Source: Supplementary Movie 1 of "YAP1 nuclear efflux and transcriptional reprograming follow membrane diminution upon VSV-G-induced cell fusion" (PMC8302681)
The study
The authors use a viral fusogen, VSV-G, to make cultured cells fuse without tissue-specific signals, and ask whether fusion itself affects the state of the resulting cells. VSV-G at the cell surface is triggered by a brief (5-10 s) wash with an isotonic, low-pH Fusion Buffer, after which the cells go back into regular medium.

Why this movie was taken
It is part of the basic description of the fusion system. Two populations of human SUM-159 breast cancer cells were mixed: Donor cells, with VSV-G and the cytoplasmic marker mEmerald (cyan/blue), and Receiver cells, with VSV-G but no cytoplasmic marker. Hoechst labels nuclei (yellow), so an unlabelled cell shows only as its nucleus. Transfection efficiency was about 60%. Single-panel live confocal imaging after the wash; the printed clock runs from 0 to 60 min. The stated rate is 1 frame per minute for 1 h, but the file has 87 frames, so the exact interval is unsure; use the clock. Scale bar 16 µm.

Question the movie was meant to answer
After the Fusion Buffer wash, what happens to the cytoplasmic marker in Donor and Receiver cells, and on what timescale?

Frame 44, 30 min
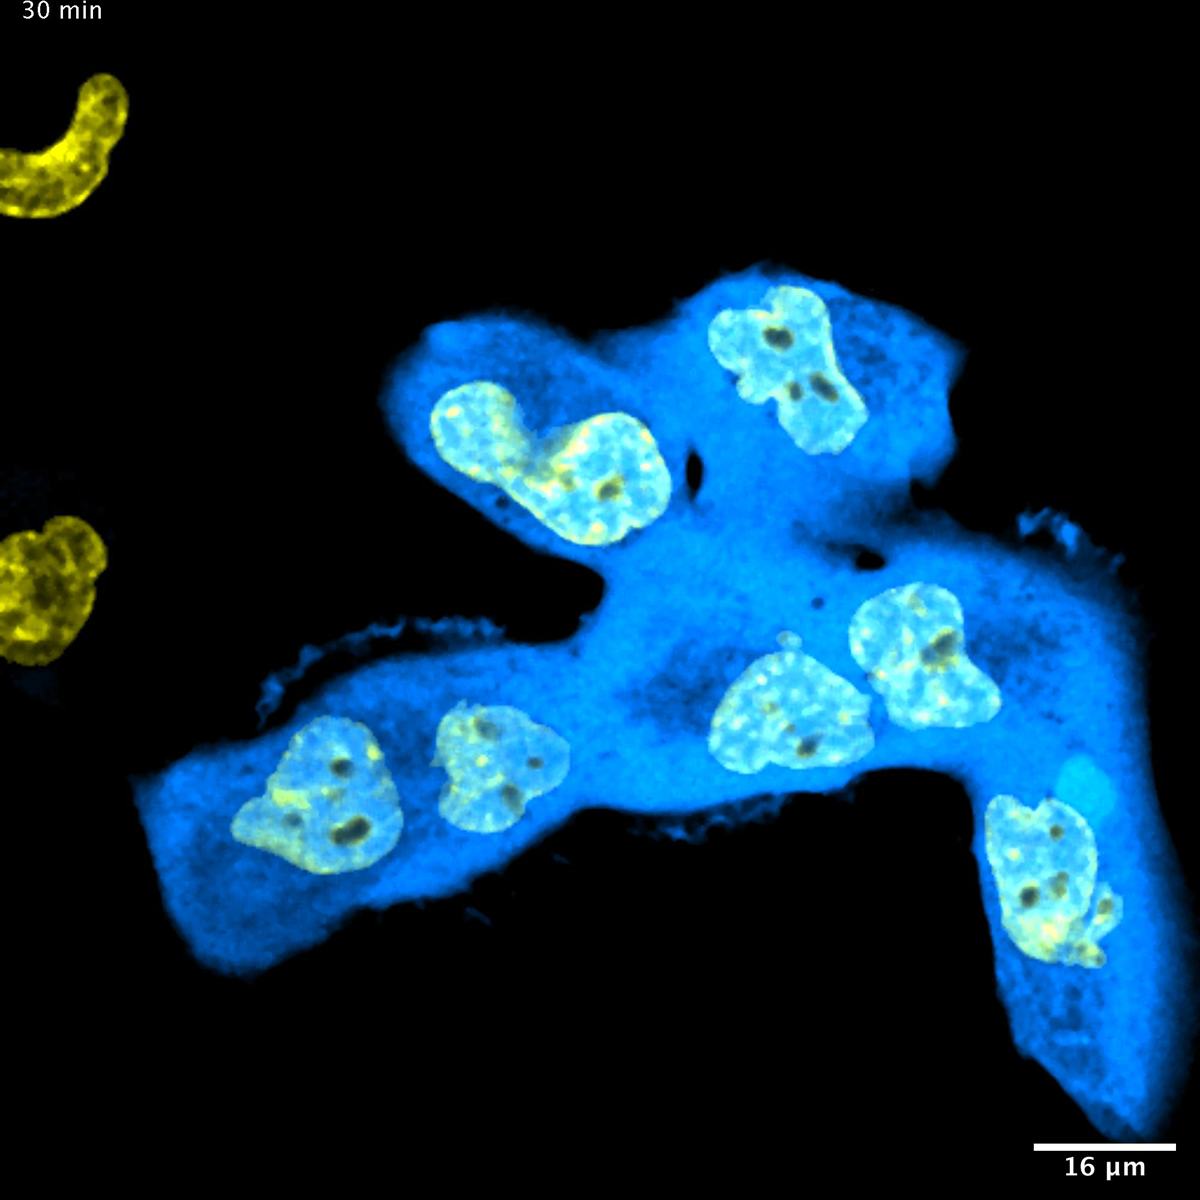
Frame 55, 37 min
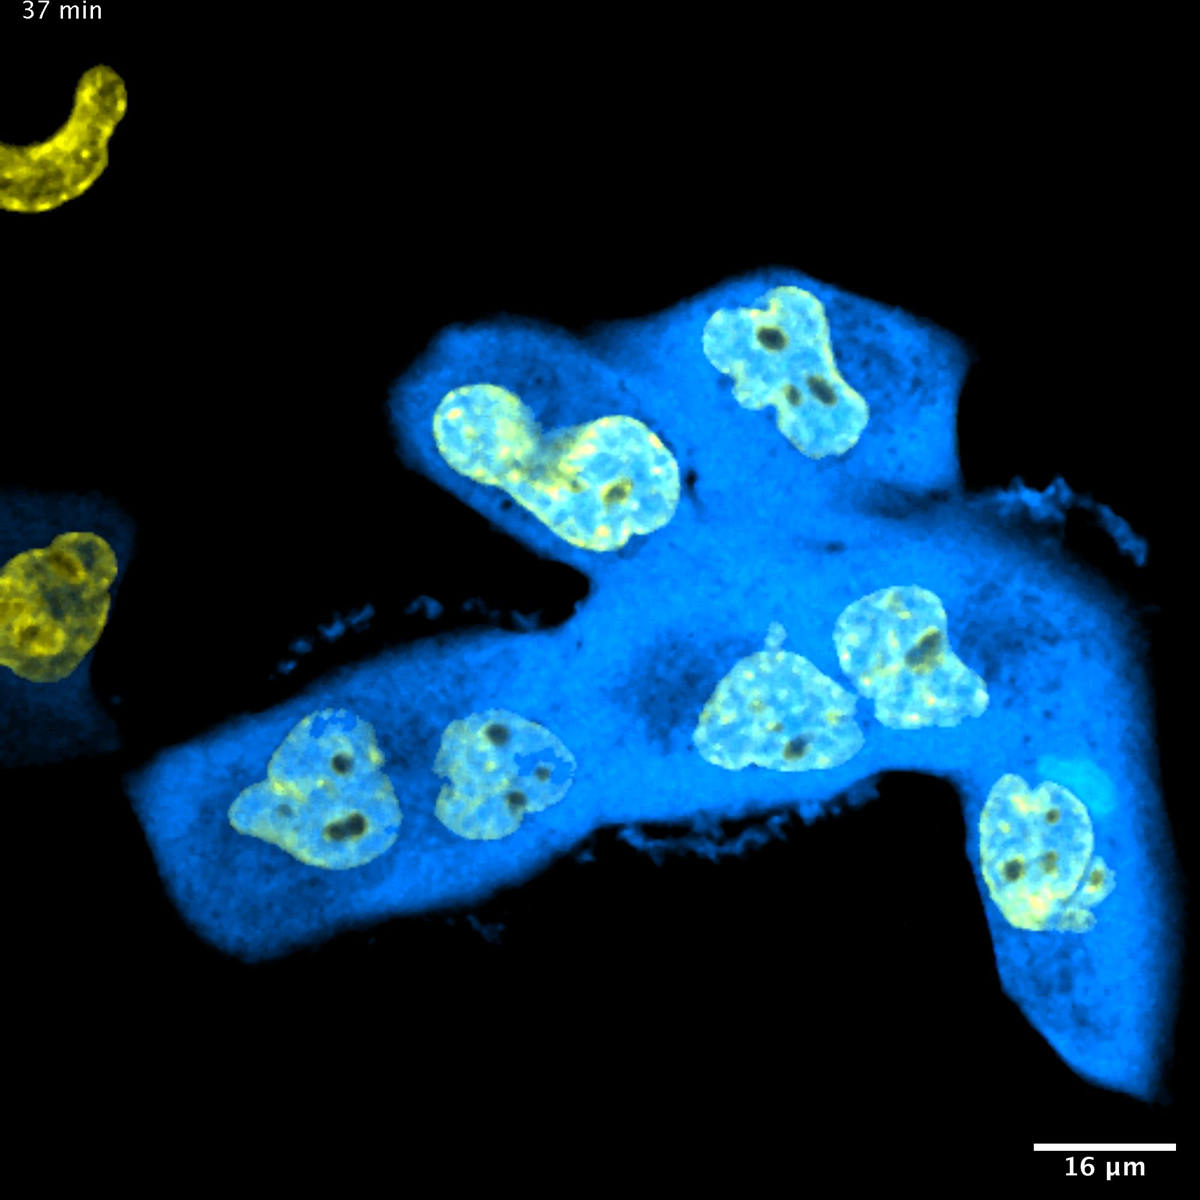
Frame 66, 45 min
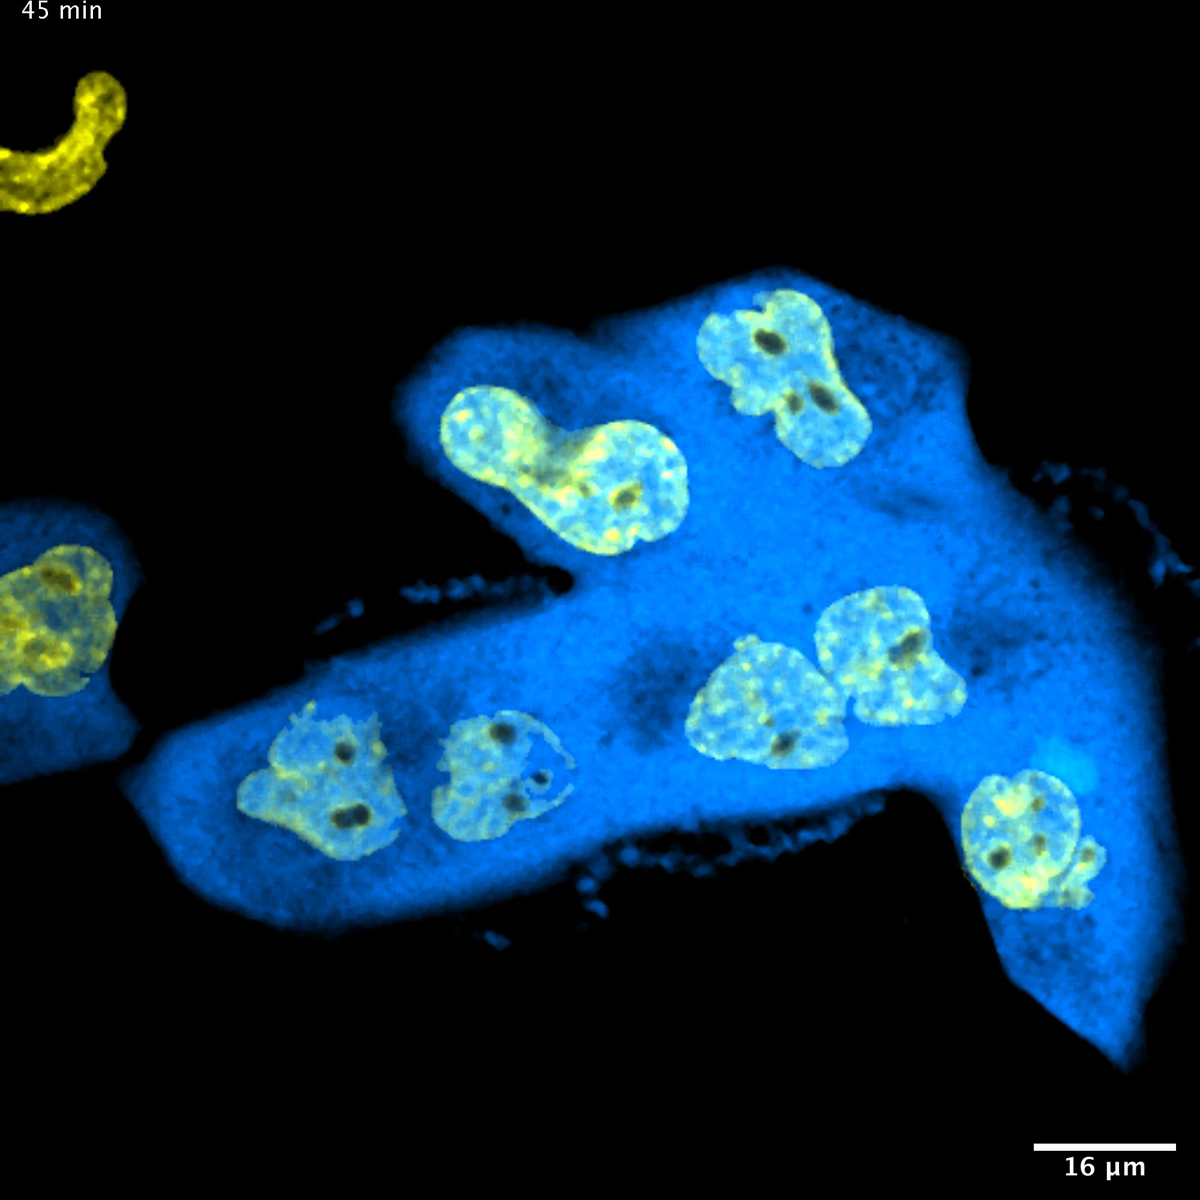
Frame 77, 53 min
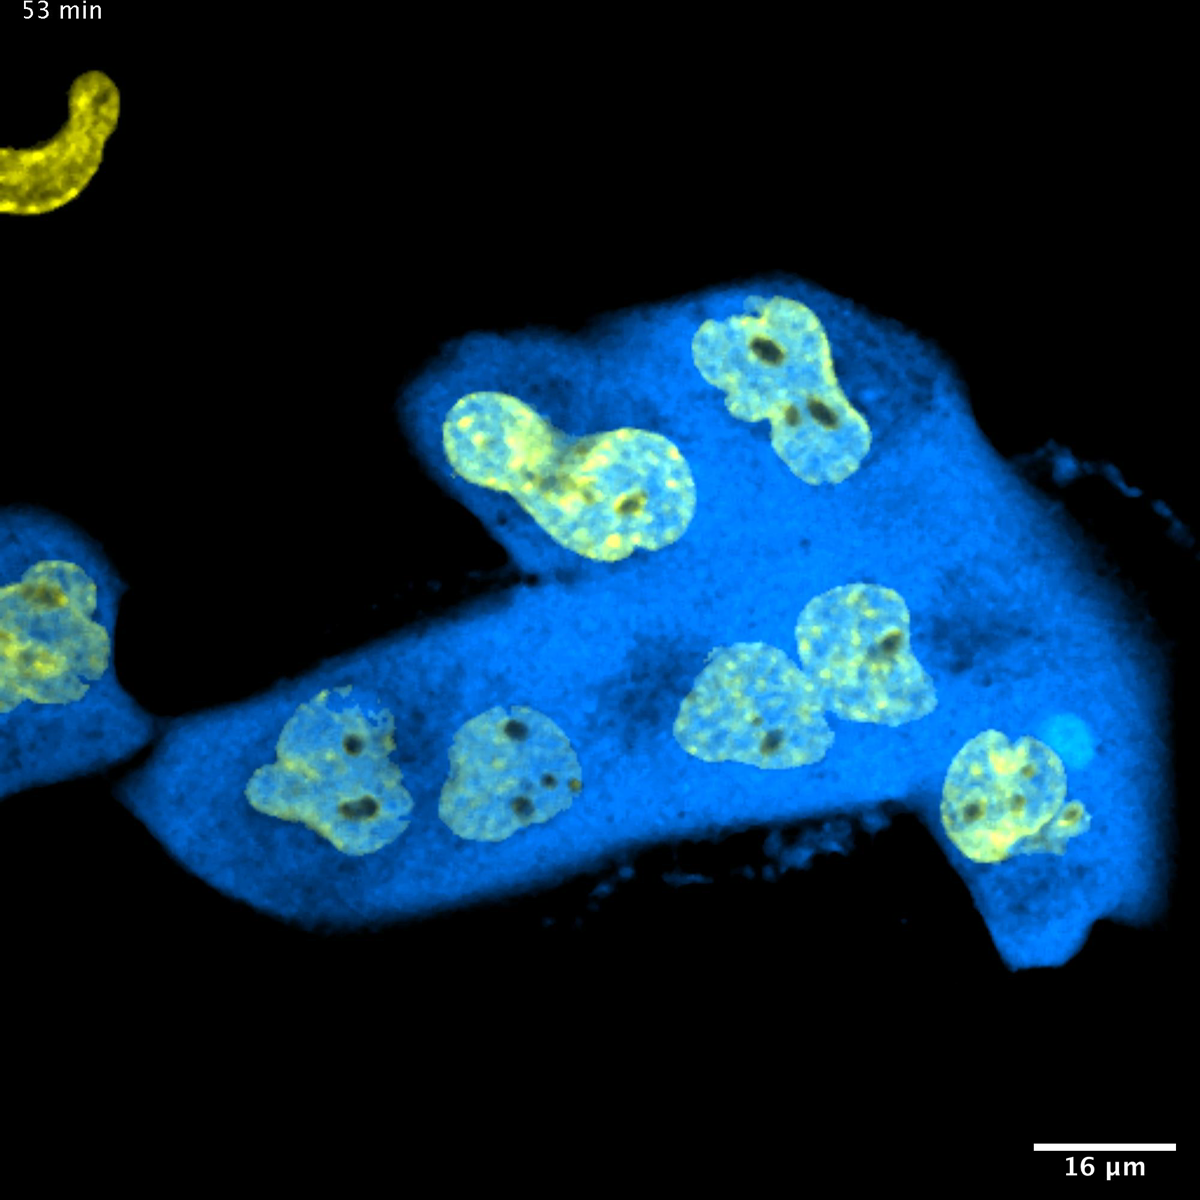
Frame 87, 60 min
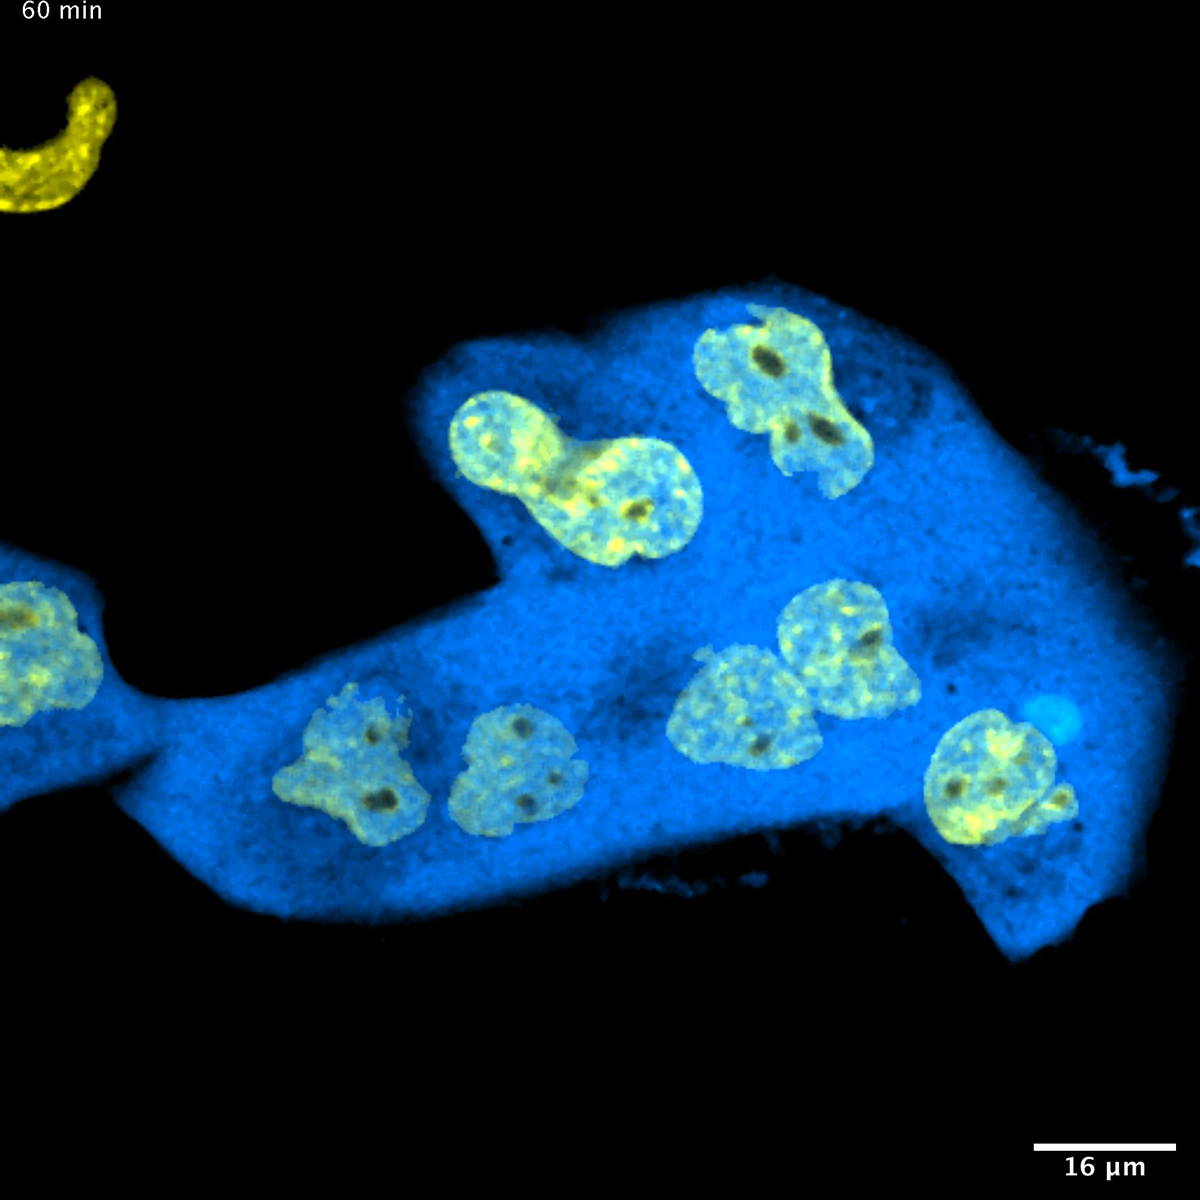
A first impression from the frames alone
One cell fills about half an hour late, mostly before any visible bridge. Early Receivers fill within minutes. This cell shows faint mEmerald only from about 27-29 min, is clearly filling by 37 min, and nearly matches the spindle end by 53 min. Its corner meets the syncytium at about 50 min and a broad bridge appears by about 57 min. The filling does not speed up at contact. A brief low-pH pulse should trigger VSV-G all at once, so the delay needs another step: a long-lived hemifusion state, a very narrow pore, a thin tether outside the plane, or relay through a fused cell outside the view.

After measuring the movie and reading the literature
One cell joins the fused group late
In one of the five unlabelled cells that filled, the syncytium's fluorescent protein arrived about 20-30 minutes after the others and mostly before a join was visible in the single image plane; the authors plot a matching late curve without discussing its cause.

What cannot be settled comes first: this single-plane movie has no membrane marker and cuts the late cell at its left edge, so the source, the conduit and the cause of delay are untested.

What is seen holds up in one cell. Of five Receivers that fill, four begin within about 6 min on the clock and one at 27-32 min, depending on detection threshold. It takes about 16 min to rise, compared with 12 min in the slowest early cell, and plateaus by about 54 min. A dark slit separates it from the spindle end of the syncytium, 2.4 um wide at 37 min and 0.65 um at 48.6 min, closing at 49 min when the cell is about 85-89% full. In the same test, three of three cleanly measured early pairs are joined as soon as both are detected. The fourth was unreadable before filling. Two cautions apply: background is clipped to zero, and the slit holds faint signal from about 40 min, so blur or thin overlap is possible.

The first reader's lack of acceleration at contact means little, because the cells were almost level. The curve does favour a conduit that widens with time. The likeliest reading, at about 60%, is a late ordinary fusion with the approaching syncytium through a join outside the plane; the paper describes boundaries opening near the coverslip first. Against this, the other pairs joined visibly in this plane, and the first signal was not on the spindle side. Those results raise the off-view partner to 23%. The claim that a brief pulse makes an extra step necessary is not established: G's change is reversible, and late contact alone may suffice.

The core finding is already in print. Supplementary Fig. 1b plots one Receiver flat to about 20-22 min and then rising, and its legend says mixing rate varies with the time of fusion. Onsets match this field if its 45 min axis is stretched to 60 min; magnitudes match only roughly. If it is the same cell, the delay may be nearer 20 min. The main-text passages give only 7-10 min equilibration. The one other movie with a usable soluble tracer shows no late cell. In Ci et al., VSV-G transfer occurs within about a minute. What remains new is modest: one cell, filled mostly before an in-plane join.

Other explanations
1. Relay or late fusion through a cell off the left edge, about 23%. For: the cell is cut by the frame; first signal is not on the spindle side; no join is visible in a plane where other pairs join visibly. Against: right columns tend to half-fill earlier (about 40-41 vs 42-43 min), though shape change could do this and diffusion should level a 10 um cell in seconds (inference). Untested.
2. Thin tether to the syncytium, about 10%. For: a small bright spot left of the spindle edge at about frames 28-31. Against: gone several minutes before filling, nothing seen later; clipping would hide a dim one.
3. Hemifusion or a tiny pore dating from the pulse, about 5%. No lipid marker, untestable. The premise that a brief pulse makes an extra step necessary is not established: rhabdovirus G change is reversible, VSV-G is needed on one partner only, and the cells may have met late. Reversibility does not itself show fusion at neutral pH.
4. Artefact (scaling, focus, splice), about 2%. Clipping sharpens the onset, but frame-to-frame change is smooth and the syncytium next to it does not rise when this cell does.

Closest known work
Nearest: PMC8302681 (source, opened). Same: a late Receiver curve, very probably this cell, with the note that mixing rate varies with the time of fusion. Left as new: one cell filling about 85% before an in-plane join, with a widening conduit preferred by fit.
PMC6045571 (Ci 2018, opened at passages). Same fusogen, acid trigger and cytosolic tracer; transfer within about 1 min, giant cells from multiple rounds of fusion, a GM1 hemifusion assay. Differs: no 20-30 min delay in the passages read.
PMC3280520 (rhabdovirus entry review, opened at passages). Reversible pH equilibrium of G; no cell-cell delay data in those passages.
PMC2646142 and PMC4464655 (not opened, abstracts only): FAST-protein pore formation and expansion, different fusogen.
Chen et al. 2008 on actin restricting fusion-pore expansion: cited in the peer-review file, not found by search, not opened.

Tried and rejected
Direction of filling from gradients: top/bottom and left/right disagree. Tether search at high gain: one transient spot before filling only. First automated gap control failed on its opening frames ('seed empty'); rerun with boxes, where bean/Donor is still invalid before filling. Fixed ROI at the authors' leftmost circle does not reproduce the purple curve. Constant conductance plus clip offset: worse fit, conditional on a linear colour table. No acceleration at contact as evidence against a spindle source: rejected, as the cell was nearly full.

